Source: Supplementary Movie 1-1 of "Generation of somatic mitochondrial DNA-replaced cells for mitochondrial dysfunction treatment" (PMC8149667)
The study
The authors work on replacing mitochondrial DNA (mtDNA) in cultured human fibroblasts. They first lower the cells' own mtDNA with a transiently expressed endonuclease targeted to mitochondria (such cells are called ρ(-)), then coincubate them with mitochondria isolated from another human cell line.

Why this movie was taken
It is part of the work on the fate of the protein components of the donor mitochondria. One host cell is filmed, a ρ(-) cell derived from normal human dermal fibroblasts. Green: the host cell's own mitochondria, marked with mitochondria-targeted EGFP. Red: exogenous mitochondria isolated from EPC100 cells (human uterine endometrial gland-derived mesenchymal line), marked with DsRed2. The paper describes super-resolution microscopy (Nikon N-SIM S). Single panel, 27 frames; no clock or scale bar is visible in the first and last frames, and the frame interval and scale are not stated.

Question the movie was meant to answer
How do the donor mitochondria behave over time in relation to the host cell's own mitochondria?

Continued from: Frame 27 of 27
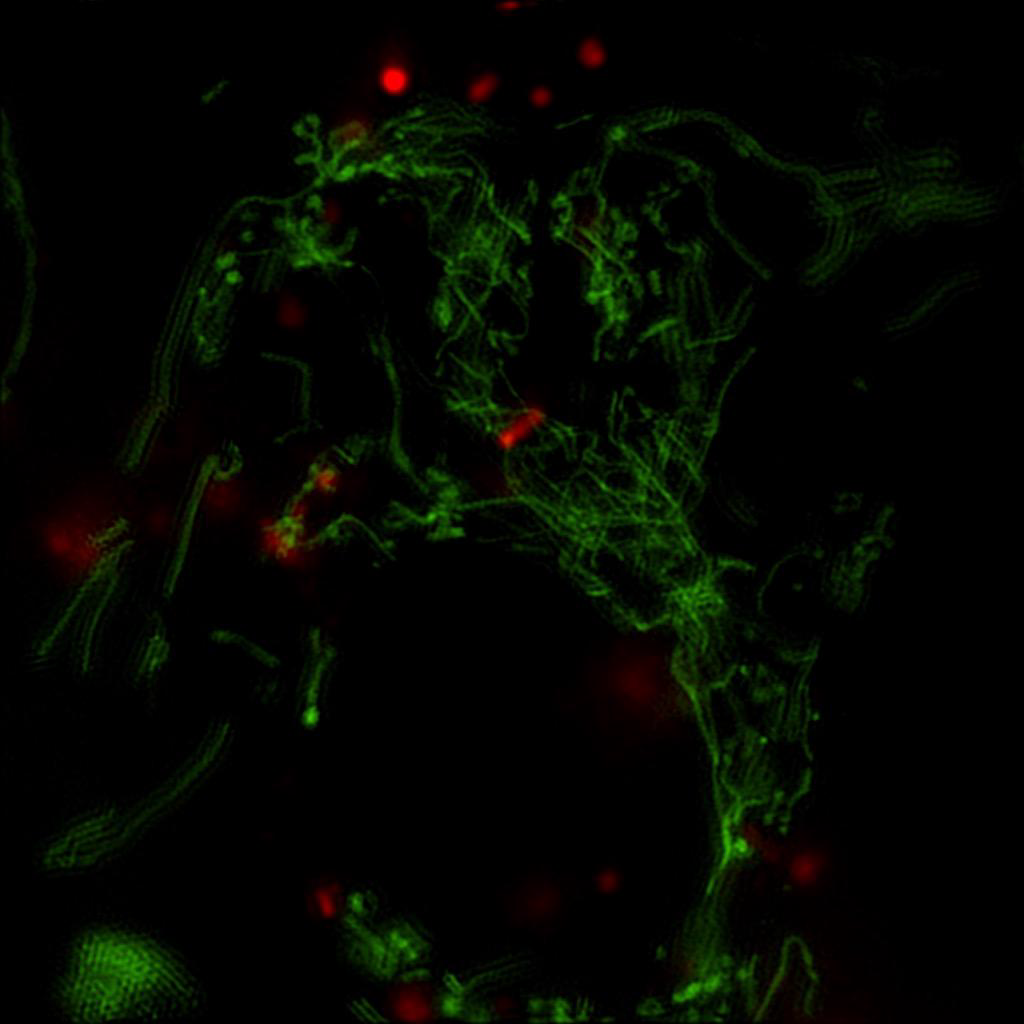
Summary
The ρ(-) fibroblast keeps its own mitochondria, marked by EGFP, as a changing network despite lowered mtDNA. Tubules probably extend along microtubules, divide through Drp1 and join through mitofusins and OPA1, though none of these was labelled. Between frames 5 and 9, a tubule beside a donor group parted in two. At frame 13, a straightened peripheral tubule reached a small neighbour, but a clear gap had opened by frame 14. A Y-junction formed at about frame 14 and came apart by frame 19. Tips also bent, forked and retracted up to frame 27.

The donor mitochondria, marked by DsRed2, mostly stayed compact and shifted little, although some drifted, and a large one approached ring-shaped host mitochondria and moved back. A donor beside a forked host tubule overlapped its short branch from frame 10, most at frame 12, and not at all by frame 17. The branch hooked by frame 19, and the donor then left focus. The focal plane shifts steadily, so late parallel lines and the sharpening of several donors are not biological changes.

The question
The movie answers partly. Donors lie beside host mitochondria, some persistently, while the host network remodels around them. The forked-tubule pair (frames 1 to 21, less certain after focus loss) and the central donor (frames 7 to 27) show this best; the authors likewise describe direct contact. Strong DsRed2 never runs along a host tubule, so apposition without detectable matrix mixing fits best. Both labels overlap at the upper EGFP cluster from frame 1, and in the donor group beside the parted tubule more clearly from about frame 17, but wrapping, a shared compartment or overlap in depth could explain this. EGFP tubules leave a trace in the DsRed2 display of about 0.3 of their own brightness, even far from donors, so dilute transfer would be hidden. One cell, in an apparently single plane, also cannot exclude later fusion or donors enclosed in vesicles. In cardiac cells, including fibroblasts, most internalised mitochondria were reported to leave endolysosomes and fuse with the host network (PMC5727261).

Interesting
1. Persistent pairing: one donor stayed near a host fork while its branch was remodelled. This could mean tethering or shared confinement, but the host tubule first slid past the donor, so I am moderately sure of the proximity to frame 21, not of a tether. Volumetric imaging with membrane, lysosome and ER markers, then correlative electron microscopy, would test it.

2. Brief host contacts: the Y-junction lasted about five frames and the peripheral contact about one, suggesting docking or kiss-and-run fusion. I am fairly sure both separated, but unsure that matrices joined. Photoactivating matrix GFP in one partner, with and without mitofusins or OPA1, would test this; comparing undepleted cells would show whether mtDNA loss matters.

3. Ring-shaped host mitochondria: rings near a large donor are already visible by frame 5, before it moved closer (frames 14 to 17), so its approach did not cause them. In other cells, rings can accompany stress or depolarization, but here they could be curled tubules or swollen bodies seen in section. I have low confidence in a donor effect. Volumetric imaging with a membrane-potential dye, comparing ρ(-) cells with and without donors, would test it.

